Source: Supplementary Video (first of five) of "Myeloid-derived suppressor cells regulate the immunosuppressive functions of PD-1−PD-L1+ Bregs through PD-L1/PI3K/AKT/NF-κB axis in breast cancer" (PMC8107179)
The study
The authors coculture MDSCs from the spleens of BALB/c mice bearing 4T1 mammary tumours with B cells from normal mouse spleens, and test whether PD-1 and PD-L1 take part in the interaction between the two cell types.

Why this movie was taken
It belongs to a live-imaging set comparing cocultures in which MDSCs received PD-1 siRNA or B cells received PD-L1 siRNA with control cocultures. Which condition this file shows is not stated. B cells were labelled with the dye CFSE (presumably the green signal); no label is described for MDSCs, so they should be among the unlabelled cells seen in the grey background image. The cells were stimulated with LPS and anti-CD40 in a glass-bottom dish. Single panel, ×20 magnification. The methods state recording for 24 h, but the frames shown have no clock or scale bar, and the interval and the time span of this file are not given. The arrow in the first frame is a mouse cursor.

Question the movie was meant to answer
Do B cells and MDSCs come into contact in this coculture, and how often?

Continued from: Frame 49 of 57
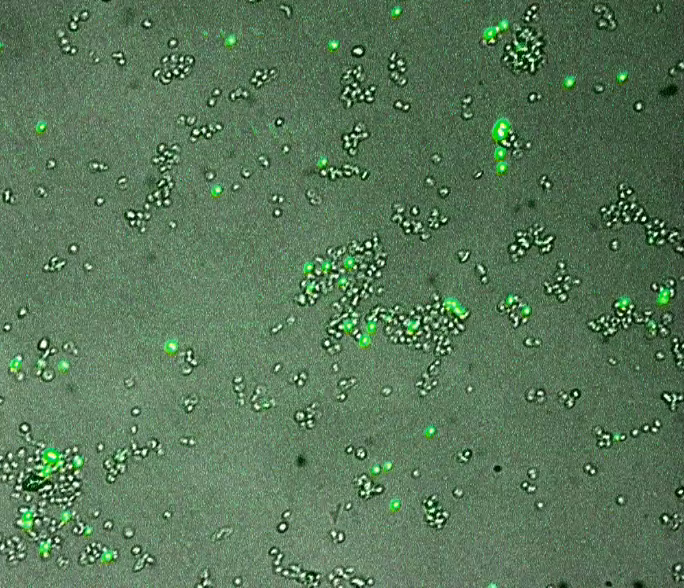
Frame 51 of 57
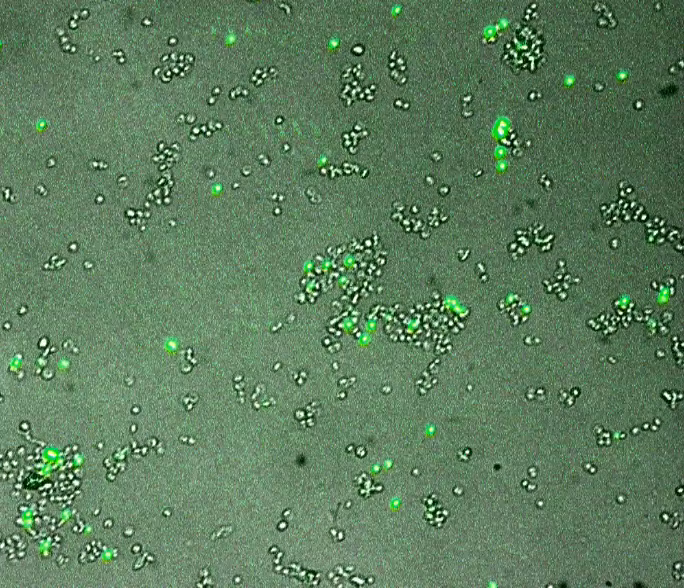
The coculture still forms no new B cell–MDSC contacts. All cells shift together by a small fraction of a cell diameter, which is drift. The CFSE-bright B cell at the end of the short unlabelled chain keeps its neighbour, and the B cells along the upper edge of the central aggregate keep their order and spacing.

The unlabelled cell in the notch between the central aggregates changes again, its compact bright body flattening into a crescent while the cells around it hold still. It is probably a loosely held cell rocking in place, because the same two appearances have alternated before; active shape change is also possible. Such local motion without travel suggests that cells can move a little where they are not firmly stuck, and that most others are held by the glass or their neighbours.

A faint, thin structure above an unlabelled pair near the lower edge keeps its outline; differences between frames are no larger than the graininess of bare glass, so it gives no evidence of a growing process. The weak CFSE signals within loose unlabelled groups also hold their strength, so they remain possible standing contacts.

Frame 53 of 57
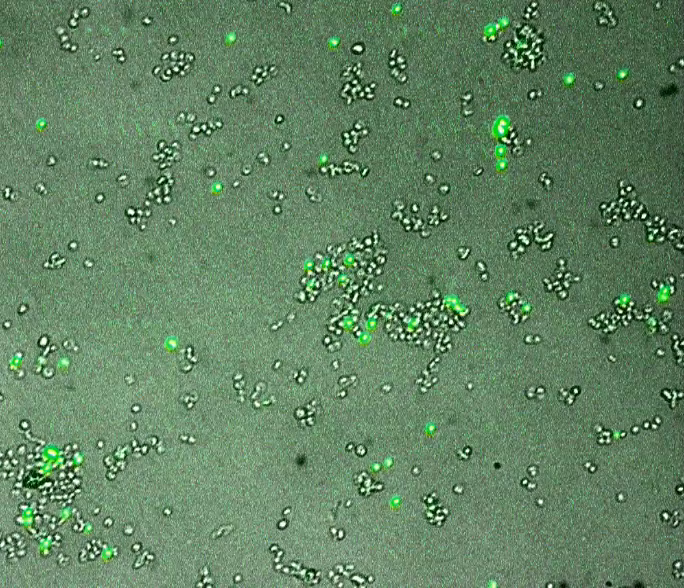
The coculture adds no B cell–MDSC contact over these two steps: every CFSE-bright B cell keeps its neighbours, including the two in the small ring-like clump beside the central aggregates, and all cells drift together only very slightly.

The faint structure above the unlabelled pair near the lower edge stays where it was, and its apparent broadening and thinning does not exceed image noise. It is neither extending nor retracting, so it is probably a fibre or debris lying on the glass, or a static process. It therefore says nothing about fluid motion.

A small, dim CFSE signal in the short unlabelled chain near the right edge keeps its place throughout. It could be a weakly loaded B cell or a labelled fragment held by a neighbour, so I count it only as a possible standing contact.

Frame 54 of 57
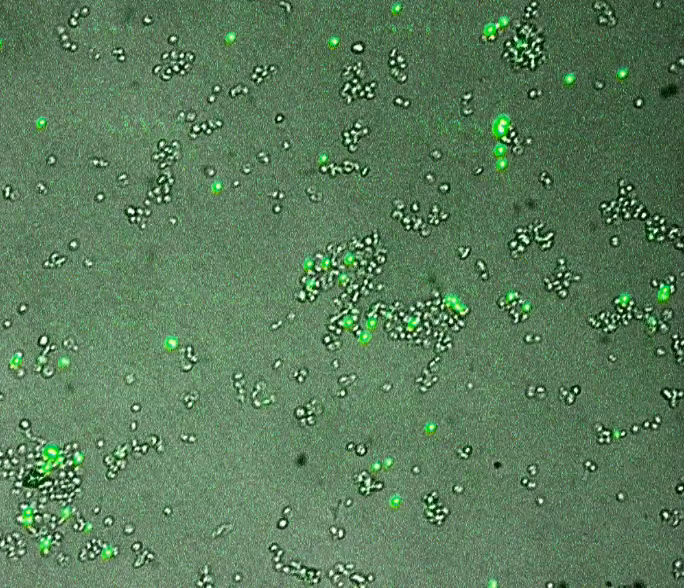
The CFSE-bright B cells and their unlabelled neighbours shift together only minutely in this step, which is drift, and the count of new B cell–MDSC contacts remains zero. The unlabelled cell in the notch between the central aggregates flips back from its flattened crescent to a compact bright body, without leaving its place. This reversal fits a loosely held cell rocking better than a cell crawling or reaching for a partner.

The solitary B cell beside the small unlabelled clump still has the small, pale body in the gap between it and the nearest clump member. It could be a cell fragment, a vesicle or a short process, and without a membrane marker it cannot be shown to join them. Since neither side moves closer, it gives no sign of pulling.

A weak CFSE signal also sits in the loose, curved unlabelled group to the right of that clump in both frames. It may be a poorly loaded B cell or labelled debris, so it is only a possible standing contact.

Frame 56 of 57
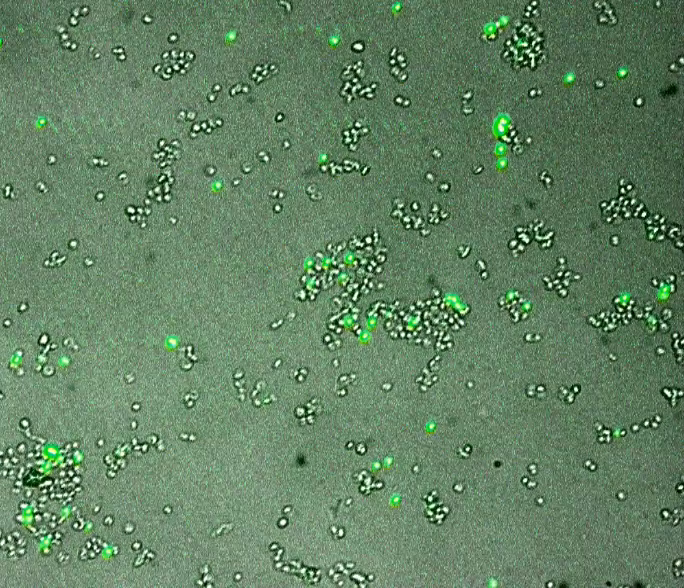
The coculture did not visibly change over these two steps. The CFSE-bright B cell perched on the end of the short unlabelled chain keeps the same end cell, and the five B cells in the upper central aggregate keep their order and neighbours. The whole field drifts by a tiny amount, so no B cell gains or loses contact with a possible MDSC.

With one frame left, contact loss has been as absent as contact formation. PD-1–PD-L1 bonds are unlikely to explain such stable contacts by themselves: in other work, single bonds are weak and dissociate within seconds or less. Integrins, nonspecific stickiness or attachment to the glass are likelier anchors here. Silencing either partner could therefore change signalling without separating these cells. Lacking a time base, a marker for MDSCs and the siRNA condition, this file shows standing adjacency but cannot give a meaningful contact frequency.

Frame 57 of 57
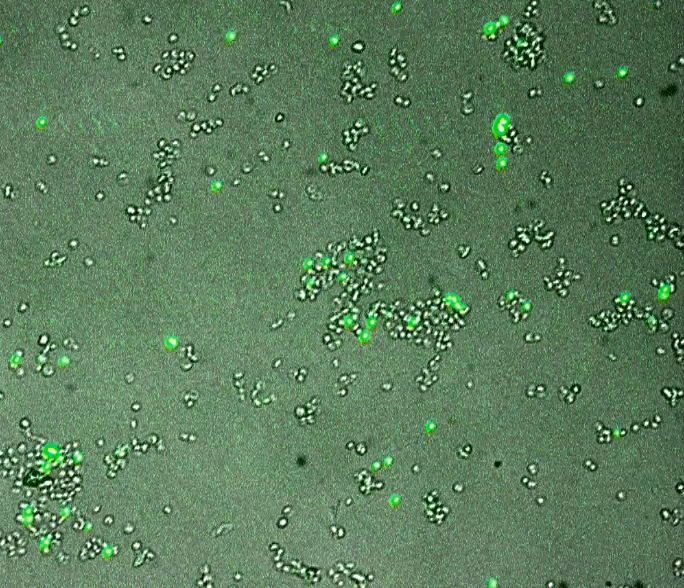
The coculture ends much as it began: in this last step no CFSE-bright B cell gains or loses an unlabelled neighbour. The two B cells just off the small clump below the central aggregates keep their spacing, as does the solitary one nearby. No encounter or separation between a B cell and an unlabelled cell has been seen.

The thin structure above the unlabelled pair near the lower edge also ends as it began: its outline differs between frames no more than bare glass does. It may be a fibre, DNA released by dying or neutrophil-like cells, or a static cell process; nothing here separates these.

The weak CFSE signal in the loose, curved group persists, so it remains a possible contact. Overall, the movie shows stable adjacency between cells that probably stick to the glass or to one another, with only a few unlabelled cells shifting or changing outline in place, and does not reveal whether PD-1–PD-L1 binding contributes.

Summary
B cells activated by LPS and anti-CD40 share the dish with MDSCs, immature myeloid cells that can restrain lymphocytes. PD-1 and PD-L1 can bind across the two cell types only where membranes touch, so contact comes first and any signalling would follow. The movie gives no clock, so times are frame numbers. In frame 1, unlabelled cells, presumably including the MDSCs, already form chains and clusters, and many CFSE-bright B cells lie in or beside them while others are solitary. Through frame 57 the B cells keep their neighbours, with no visible crawling, division, lysis or blast enlargement. The field drifts one way until frame 38 and has largely returned by frame 57, carrying all cells equally, so this is not migration. After this drift is removed, nearly all cells hold position to within about two hundredths of a cell diameter, less than free Brownian motion should allow within about a second, so most are probably stuck to the glass or to each other. A few unlabelled cells do change: one loses a blunt side lobe (frames 13–14), an elongated member of a small cluster resolves into two rounded bodies (43–44), and one between the central aggregates repeatedly rocks or changes outline.

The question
The movie answers this partly. Frames 1, 26, 35, 49 and 57 show B cells persistently adjacent to unlabelled cells, notably in the central aggregates, at the end of a short chain, and in the small ring-like clump. Contact with MDSCs is therefore plausible, but without an MDSC marker or membrane resolution it is unproven. No clear contact forms or breaks in any frame, so the observed number of new encounters is zero. This cannot become a frequency, because the time span is unknown. The siRNA condition is also unstated, so the file alone says nothing about PD-1 or PD-L1 dependence.

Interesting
First, solitary B cells hold their positions as firmly as clustered ones (frames 1–57). Three of the four sister recordings (MOESM8, 9 and 11) show cells rearranging within a few frames, while MOESM10 is almost as still as this one. Stillness is therefore not a feature of every coculture in the set, but it could reflect the condition, sticking to the glass, cell health or a shorter frame interval; I am confident of the stillness, not of its cause. Timestamps, a viability dye, and passivated versus ICAM-1-coated glass would test it.

Second, B cells often lie at the edges of unlabelled clusters and beside other B cells, including one very bright group. This could reflect selective adhesion, or simply density and clumping before plating; my confidence is low. Comparing positions with randomised ones, labelling MDSCs with Gr-1 and CD11b, and blocking LFA-1 would separate these.

Third, the only cells that visibly change are unlabelled. The lost side lobe near the debris-bearing aggregate (frames 13–14) may be a retracted protrusion from a living myeloid cell, or a small body coming loose; the rocking cell between the central aggregates may be turning passively or actively. I am confident that the changes occurred, but not that they are active. A membrane dye, MDSC markers and a reversible actin inhibitor would test this. The thin strands near the unlabelled pair and at the debris-bearing aggregate stay unchanged from frame 1 to 57 and could be fibres, DNA or static processes.

